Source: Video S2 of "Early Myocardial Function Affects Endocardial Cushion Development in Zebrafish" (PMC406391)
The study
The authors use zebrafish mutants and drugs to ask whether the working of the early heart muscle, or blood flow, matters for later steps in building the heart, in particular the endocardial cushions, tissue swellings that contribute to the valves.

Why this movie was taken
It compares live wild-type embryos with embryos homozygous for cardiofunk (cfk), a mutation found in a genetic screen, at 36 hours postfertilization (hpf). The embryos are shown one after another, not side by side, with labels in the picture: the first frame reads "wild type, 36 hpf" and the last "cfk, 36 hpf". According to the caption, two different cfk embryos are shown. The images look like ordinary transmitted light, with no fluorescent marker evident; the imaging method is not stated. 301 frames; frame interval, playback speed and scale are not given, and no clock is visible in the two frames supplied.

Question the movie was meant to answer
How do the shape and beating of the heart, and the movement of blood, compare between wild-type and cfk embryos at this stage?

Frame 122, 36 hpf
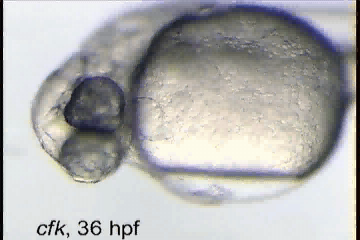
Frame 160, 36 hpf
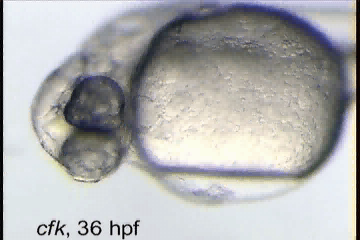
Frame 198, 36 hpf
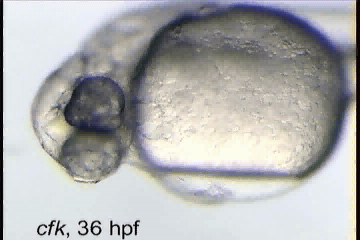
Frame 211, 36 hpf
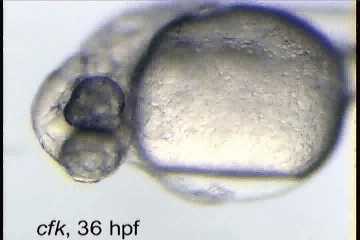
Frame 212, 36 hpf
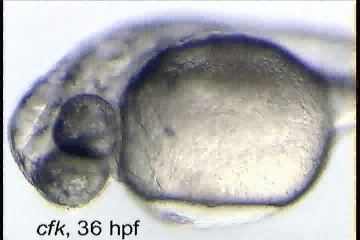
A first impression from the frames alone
Orderly contraction waves run through both mutant hearts without visible venous return. Seen: in both mutants a darkening sweeps from the yolk side of the chamber toward the head on each beat (about every 16 and 14 frames in the notes), and in the first mutant the wall clearly shortens. Grains and the granular patch keep their places, whereas wild-type grains drift steadily toward the heart. Known: the background allele affects an actin of sarcomeric type [PMC406396], and some backflow is normal in young hearts [PMC3751826]. Inference: excitation and its timing seem largely spared, while the step from wall motion to net transport fails. This could be because the lumen never closes, blood sloshes back, outflow is blocked, or few cells entered circulation. Rhythm and visible wall motion alone would then be poor evidence that endocardium receives normal flow.

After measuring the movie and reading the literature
Weak mutant hearts beat in orderly, fruitless waves
In two of two filmed zebrafish embryos with a faulty heart-muscle actin, each heartbeat runs as a regular wave across the chamber with a period close to that of the one normal embryo shown, yet no cells can be seen streaming back to the heart over the yolk.

A heart can beat in good order and still move no visible blood. Two of two cardiofunk embryos filmed at 36 hpf show this, and in outline the authors said so. First, the limits: the movie cannot test excitation, lumen closure, backflow inside the heart or plasma flow, and it contains one wild-type embryo.

The observation holds. The period is 15.9 and 14.4 frames in the mutants against 15.5 in the wild type. A dark band starts on the yolk side and crosses toward the head in about 0.4 of a cycle. Five regions darken in order on 5 of 5 beats in each mutant. Because I chose those regions after seeing the pattern, I also predicted each beat's direction from the other frames: it agreed on 5 of 5 and 6 of 6 beats. The second mutant's head rocks with the heart, but the yolk barely moves and the order survives registration. The outline clearly draws in only in the first mutant.

In the wild type, streaks run toward the heart over the yolk. Scanning lines across the yolk, strong directional motion appears on 15 of 34 wild-type lines and on 0 of 47 and 0 of 41 mutant lines. Two hand-placed lines in the first mutant gave a weak positive signal, and sensitivity is poor at the front of the second, so slight drift is not excluded. The granular patch stays put in both.

One comparison went against a stronger claim. The wild-type wave, blurred by moving blood, is ordered on only 3 of 6 beats, and its fitted direction, though headward, differs vertically. I therefore say that the mutant wave is orderly, not that it is normal. That excitation is spared is inferred from wall motion. Weak force is the simplest cause, given the mutant actin's poor polymerisation and the reported weak contractions without circulation; why transport fails remains open.

At 72 hpf the one mutant filmed beats at nearly the wild-type period while its blood reportedly regurgitates. The source paper, in the text and figures checked, measures no rhythm or wave. Elsewhere, hearts that cannot contract still conduct in an early, orderly pattern, and contractility mutants differ widely in reversing flow. The general lesson, that wall motion is poor evidence of normal endocardial flow, is already in print, and the paper's BDM experiment also separates contraction from flow. What is left is a modest new case. Calcium imaging with tracer beads in the same embryos would settle which step fails.

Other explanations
1. Blood sloshes forward and back, so net flux is near zero. For: toggling by 48 hpf and regurgitation at 72 hpf are reported. Against: no cells resolved in the chamber at 36 hpf. About 40% as a contributing cause; compatible with the main explanation.
2. Fluid circulates but few cells entered the vessels. For: plasma is invisible here, and the stationary patch in both mutants could be pooled cells (inference). Against: the authors report no circulation and weak contraction. About 10%.
3. Blocked inflow or outflow. No direct evidence; about 5%.
4. The wave is embryo motion. For: cfk2 head rocks at the beat. Against: yolk-registered order persists, and direction holds on every beat. Below 3%.
5. Return flow missed by plane, view or contrast. For: mutants lie differently; weaker sensitivity at the cfk2 front; 0.25-0.30 on two cfk1 lines. Against: 0 of 88 scanned mutant lines exceed 0.3. About 10%.
6. The wave is orderly but abnormal in path or speed. Not testable, because the wild-type wave is obscured. About 15%.

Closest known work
PMC406391 (opened, source): same mutant, weak contraction without circulation; rhythm and wave not quantified.
PMC2430899 (opened at passages): nearest for conduction. At 48 hpf sih hearts, which do not contract, show an AV delay like wild type; by 100 hpf immature ventricular activation and intermittent block, with similar patterns in weak-contractility mutants (unpublished data there). Differs: calcium imaging, other genotypes; cfk not named in the passages read.
PMC5747520 (opened at passages): tnnt2a-knockdown hearts at 36 hpf activate evenly, compatible with peristalsis.
PMC2773122 (opened at passages): contractility mutants and knockdowns differ widely in retrograde flow fraction, which bears on valves; cfk not among the four listed.
PMC3751826 (opened at passages): backflow after the peristaltic wave in wild type at 20-30 hpf.
PMC406396 (opened): synopsis; abnormal contractions in cfk.
Left as new: only the measured regular, one-directional wave in two cfk embryos at 36 hpf.

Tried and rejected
Embryo rocking as source of the wave (rejected; a first script failed). Circular choice of regions (checked by held-out beats). Red cells as source of the darkening (no distinct colour signal; not positively excluded). Flow beneath and across the mutant yolk (no coherent streaks; 0 of 88 lines above 0.3). Normal wave path or speed (dropped: wild type ordered on 3 of 6 beats). Absolute heart rate (frame interval unknown). Lumen closure and backflow (not resolved).

